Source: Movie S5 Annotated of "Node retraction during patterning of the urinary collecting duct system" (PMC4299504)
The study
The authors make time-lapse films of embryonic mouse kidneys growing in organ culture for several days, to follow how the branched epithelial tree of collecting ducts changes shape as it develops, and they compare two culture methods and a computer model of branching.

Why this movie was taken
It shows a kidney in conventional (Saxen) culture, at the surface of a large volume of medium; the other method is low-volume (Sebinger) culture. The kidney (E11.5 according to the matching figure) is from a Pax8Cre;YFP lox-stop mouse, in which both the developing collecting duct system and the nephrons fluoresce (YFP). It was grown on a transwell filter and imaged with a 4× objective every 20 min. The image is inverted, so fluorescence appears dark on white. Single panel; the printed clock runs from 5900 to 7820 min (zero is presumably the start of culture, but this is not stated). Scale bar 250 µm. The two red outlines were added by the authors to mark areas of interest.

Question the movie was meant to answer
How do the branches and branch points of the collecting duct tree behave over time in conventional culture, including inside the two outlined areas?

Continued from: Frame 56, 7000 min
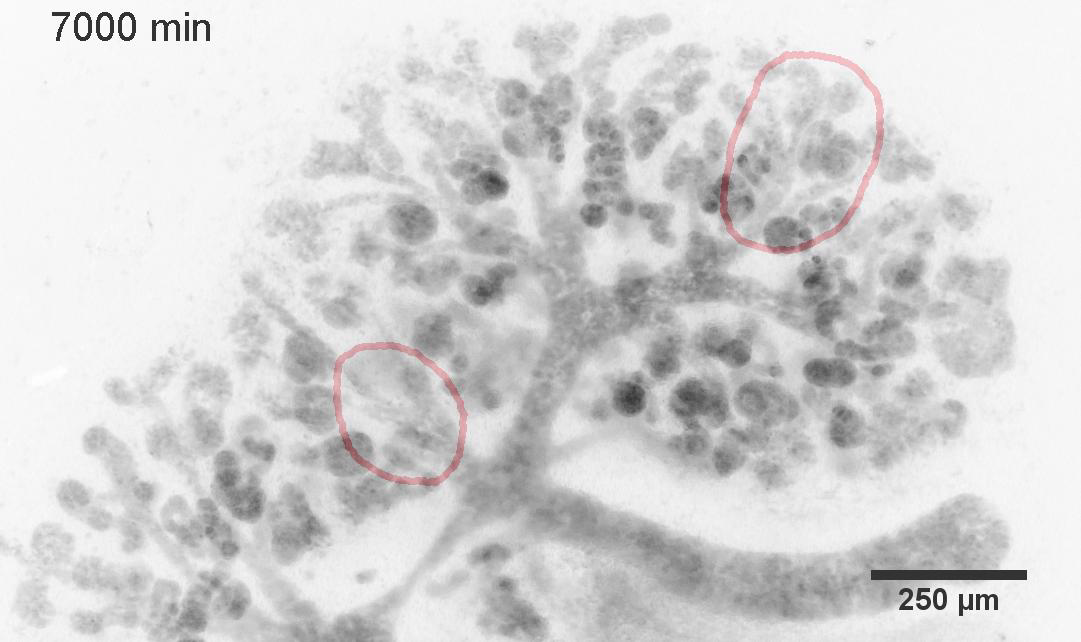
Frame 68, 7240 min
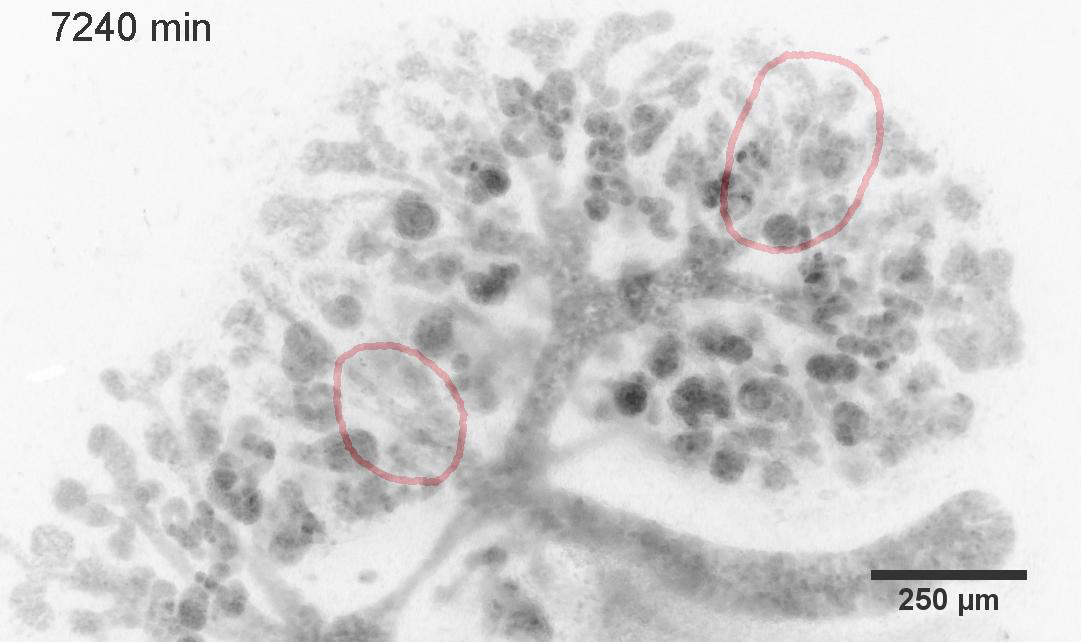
In the deeper outline, a branch point moves toward the trunk. The pale gap between two slanting ducts, slim at 7000 min, becomes a clear opening and extends about 20 µm along the ducts toward the ureter junction, so the daughters are separate for longer and their shared part is shorter. The gap lengthens steadily at one end, which a general focus change would not do, although stroma spreading between overlapping ducts could look similar.

The large upper fork meanwhile moves about 10 µm farther from the ureter junction. On the right, inner nephrons barely move, while the marginal lobe and the presumed ureter's free end advance about 10 µm. The lobe's outline also divides into smaller bulges, possibly budding duct tips, but overlapping bodies could do the same.

The nephrons keep reshaping. Beside the upper trunk, the beaded column breaks into staggered, rounded pairs and its lowest bead shifts toward the rest. Beyond the twin body beneath the main side branch, blurred small profiles resolve into a chain of beads, as lengthening, coiling tubules would. The oval body's rounded core becomes more distinct within its surrounding band, which modestly favours a developing renal corpuscle, though YFP cannot confirm it. In the peripheral outline, the daughter ducts stay side by side as small bodies shift and fade.

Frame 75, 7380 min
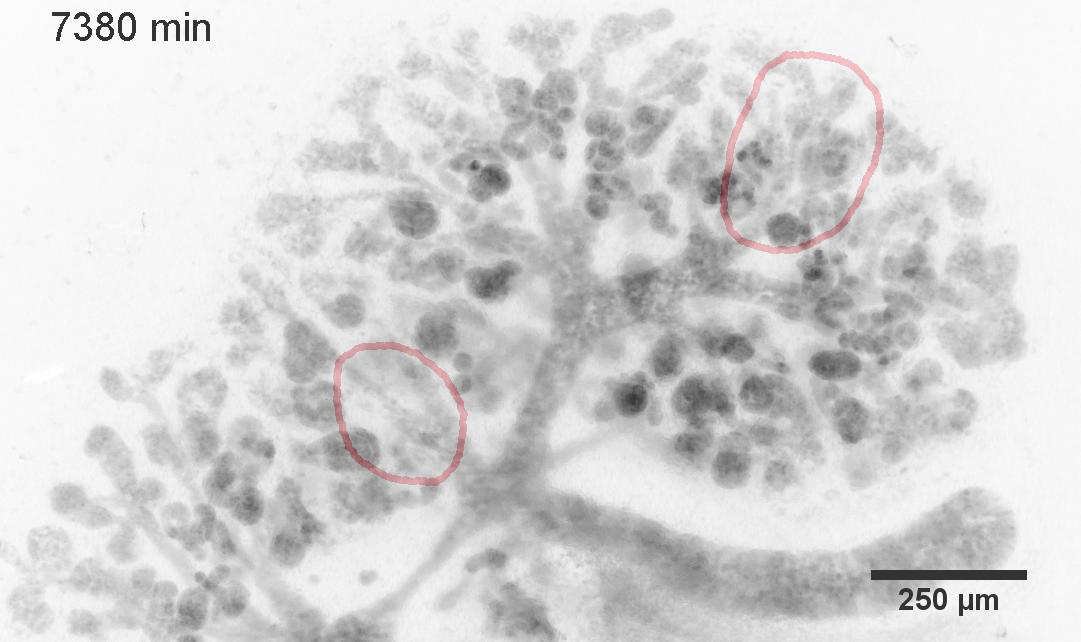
The deeper outline's branch point keeps moving toward the trunk. The pale gap between its two slanting ducts extends a further 8 µm or so along them, leaving long, nearly parallel daughters; the gradual advance from the same end continues the previous four hours.

The kidney spreads slowly around this. The large upper fork moves about 5 µm farther from the ureter junction. On the right, outer bodies and the pale marginal lobe move out by about 5–8 µm, and the presumed ureter's free end by less. The outermost bodies of the lower left lobe shift outward by about 5 µm. Expansion is uneven, as local growth could make it, though flattening may contribute.

The nephrons reshape gradually. Beneath the main side branch, the inner part of one two-lobed body loses definition while its outer lobe stays compact. The neighbouring oval's rounded core stands out more as the band beside it fades; that could be a tubule bending out of focus, so it adds little to the renal corpuscle reading. In the peripheral outline, a small cluster resolves into beads, while the round nephron at the base stays almost where it was.

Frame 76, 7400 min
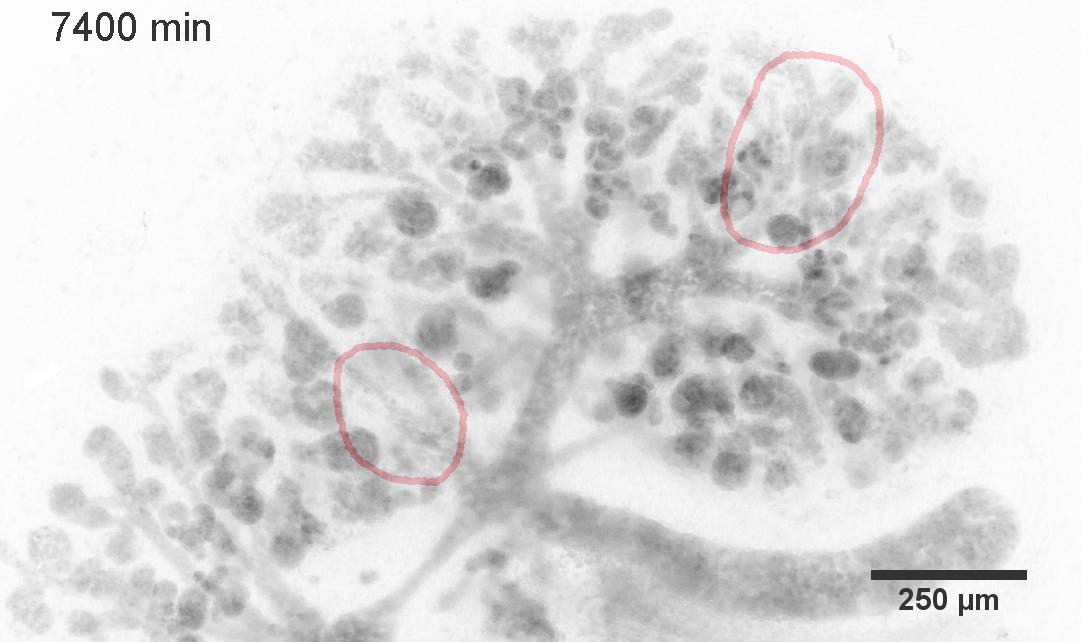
The kidney does not visibly change its architecture in these 20 minutes. The trunk, its forks and the presumed ureter keep their positions and width, and the nephrons beneath the main side branch hold their outlines and spacing.

Only internal definition differs. The oval body's rounded core blends a little more into the tissue beside it, and most nephrons look paler. The whole field becomes paler and loses about 10% of its contrast in the same step, so this is not a loss of YFP or an unfolding tubule, and it says nothing for or against a renal corpuscle.

The gap between the two slanting ducts in the deeper outline persists at the same length, so its opening over the previous hours was not a one-frame effect. In the peripheral outline the ducts keep their connections. Outward spreading and the inward shift of branch points at their recent pace would be too small to detect here.

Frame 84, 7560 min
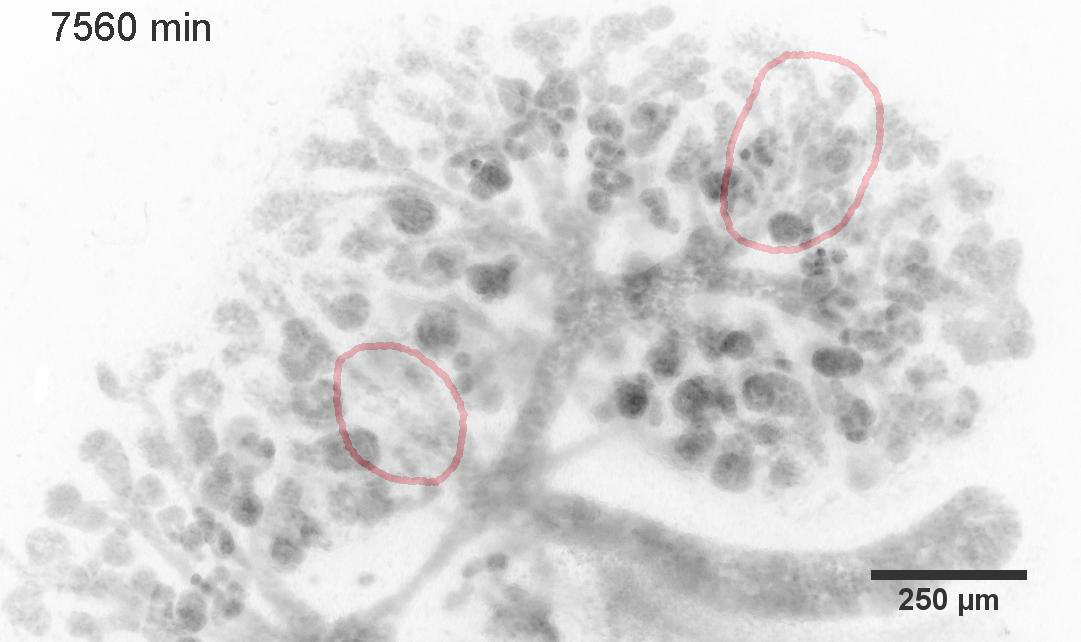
The upper trunk has become a much thicker duct, and the kidney goes on spreading at its right side. Above its large fork the trunk now measures roughly 65–70 µm between its pale borders, clearly wider than at the start of the movie, while the trunk nearer the ureter has not widened. A trunk would gain girth this way if branches and their cells are drawn into it, but growth of its wall or lumen would also do.

Over these 160 minutes the pale marginal lobe and the outer nephrons beneath the main side branch move out by roughly 5–10 µm, the presumed ureter's free end by less, and inner nephrons barely at all. The large upper fork moves about 7 µm farther from the ureter junction.

Some nephrons reshape gradually. The oval body keeps its rounded core and curved band; a folded tubule and a developing renal corpuscle both remain possible. Just outside the base of the peripheral outline, a small cluster settles into a short stack of bands, probably tubule folds.

In the deeper outline, the slanting ducts look patchier, but the gap between them keeps its length and place, so they are not lost. The branch point there pauses over this interval.

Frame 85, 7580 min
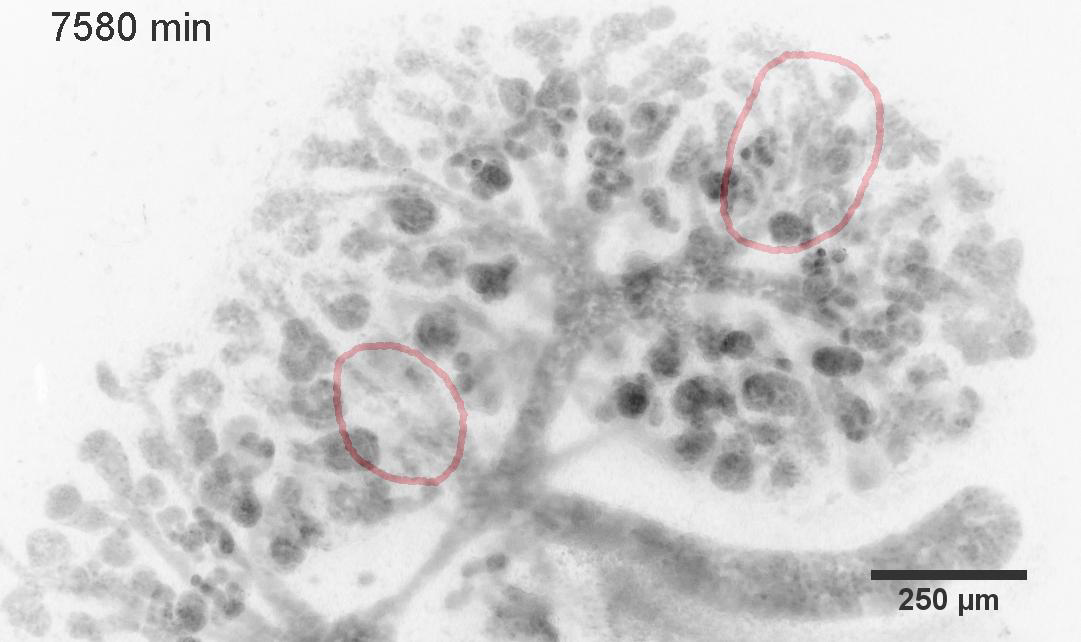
The kidney does not visibly change its architecture in these 20 minutes. The trunk, its forks and the presumed ureter keep their positions and width, and the nephrons beneath the main side branch, including the two-lobed body and the oval, hold their outlines and spacing. The whole field, empty background included, is darker and gains about 14% contrast, so the deeper tone of several nephrons does not mean more YFP.

The same step makes the slanting ducts in the deeper outlined area stand out more while neighbouring bodies stay put. A lost duct would be unlikely to re-form this fast, so the ducts were present all along and only poorly shown. The finer texture inside the oval body, whose edge does not change, has the same likely cause.

No branch point moves detectably in either outline, and outward spreading at its recent pace would be too small to detect here.

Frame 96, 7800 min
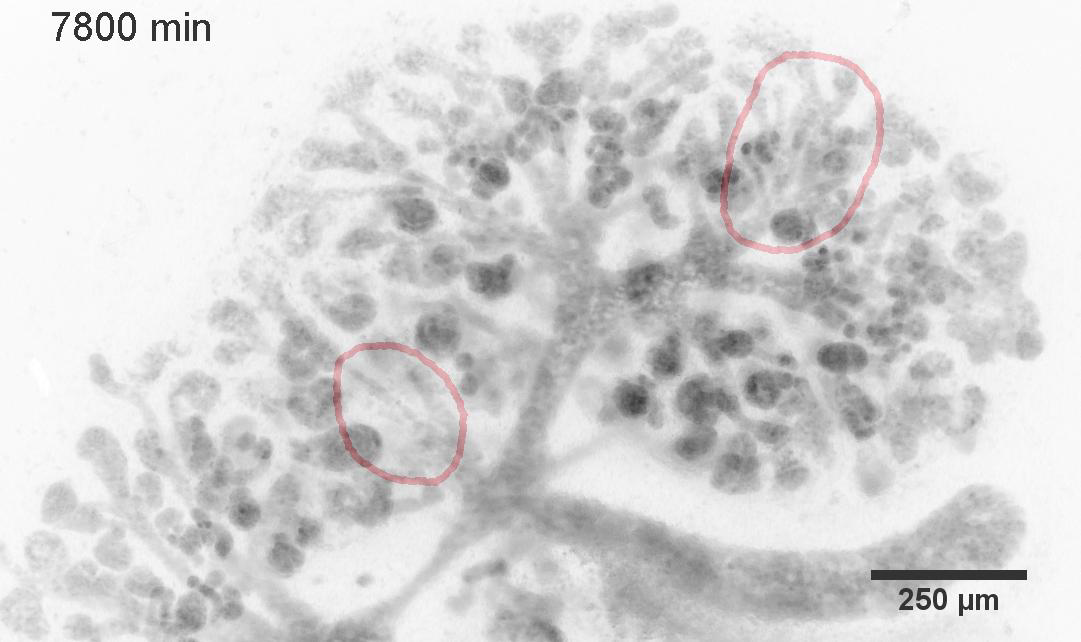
In the deeper outline, the branch point moves toward the trunk again. The pale gap between the two slanting ducts extends roughly 10–15 µm closer to the ureter junction over these hours, so thin daughters now run side by side across most of the area. This is what a fork shifting back toward the trunk makes, with its daughters lengthening at the shared stalk's expense. Stroma widening between overlapping ducts could imitate it, and a flat image cannot fully exclude that.

In the peripheral outline, pale ducts fan out from its base between small nephrons. The round nephron body at the edge of the deeper outline becomes clearer.

The large upper fork moves about 10 µm farther from the ureter junction, and the marginal lobe and outer nephrons on the right move out by roughly 5–15 µm; the presumed ureter's end moves less. Beneath the main side branch, the oval's core and curved band stay distinct as its outer part pales, perhaps as a tubule leaves focus. Beside the upper trunk, the lowest beads of the ladder draw together into one lobed mass, through either folding or overlap.

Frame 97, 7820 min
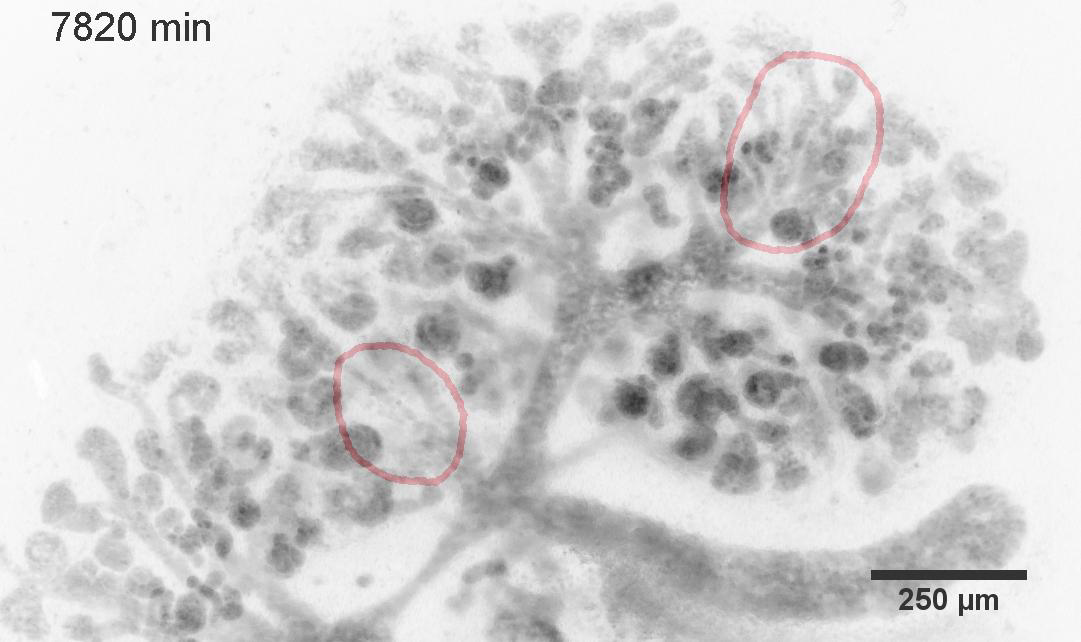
The kidney does not visibly change its architecture in these last 20 minutes. The trunk, its forks and the presumed ureter keep their positions and width, and the nephrons beneath the main side branch hold their outlines and spacing. Slightly crisper grain inside several nephrons comes with unchanged edges and a darker background, so it does not indicate more YFP or folding. The side-by-side ducts in the deeper outline and the fanned ducts in the peripheral one persist.

Across the 32 hours, the tree has been reshaped without losing its main layout. In the deeper outline, the gap between two ducts has lengthened toward the trunk by about 50 µm since about 6900 min, and in the peripheral outline one crotch moved about 20 µm toward its base between 6480 and 7000 min. The upper trunk has thickened from about 40 to 70 µm, while its large fork has moved about 55 µm away from the ureter junction. Branch points among the finer ducts are therefore not fixed once made.

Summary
The collecting duct tree grows from the ureteric bud. Its tips branch in response to mesenchymal signals such as GDNF, and it induces nephrons through Wnt9b (PMC3928513) that later join the tree. From 5900 to 7820 min, the tree keeps its overall layout while its ducts are reshaped. Finer branch points in both outlines move toward the trunk, and the upper trunk thickens from about 40 to 70 µm while the trunk nearer the ureter does not.

The organ spreads. Its right margin moves out by about 120 µm and the presumed ureter's free end by about 65 µm; growth and flattening could both contribute. The ureter junction stays nearly fixed, but the large upper fork ends about 55 µm farther from it.

Nephron bodies round up, separate into beads or resolve into bands, notably beside the upper trunk (6480–6980), probably as tubules coil. Most changes in tone over 20 minutes (6000, 6600, 6860, 7000, 7400, 7580) were steps in overall image brightness and contrast, not biology.

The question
Branch points are not fixed once made. In the deeper outline, patchy ducts (5900–6480) become two nearly parallel ducts separated by a pale gap. The end of that gap advances toward the trunk by about 50 µm between about 6900 and 7820 min, roughly 3 µm per hour with a pause at 7400–7560. In the peripheral outline, the crotch between two daughter ducts holds until about 6480 min, then moves about 20 µm toward its base by 7000, while the nephron beside it moves about 20 µm outward. Both fit nodes shifting down their stalk, so daughters lengthen as the shared part shortens. The steady, one-ended advance argues against focus alone; ducts or stroma sliding past each other in depth cannot be excluded. The movie shows this in conventional culture but cannot by itself compare culture methods.

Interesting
1. The upper trunk thickens by about two thirds as finer branch points move inward. Retracting nodes could feed duct tissue into the trunk, but wall growth or a wider lumen would also do. Sure of the widening, unsure of its cause. Test by tracking mosaic-labelled duct cells in 3D.

2. The large upper fork moves away from the ureter junction while finer forks move inward. Duct generations may remodel differently, or tissue spreading may carry the large fork outward. Sure of the shift, unsure of its cause. Test with 3D tracking around both kinds of fork.

3. The oval nephron beneath the main side branch keeps a rounded core and curved band (6980–7820), and several bodies in the lower left lobe look ring-like by 7820. These could be renal corpuscles or folded tubules. Low confidence; test with confocal imaging and WT1, nephrin and LTL staining.

4. Pale speckles in the main side branch become conspicuous (from about 6860, strongest at 7400–7820). They might be small lumens, vacuoles, dying cells or cells without YFP. Fairly sure they are there, unsure what they are. Test with E-cadherin, apical markers and cleaved caspase-3.

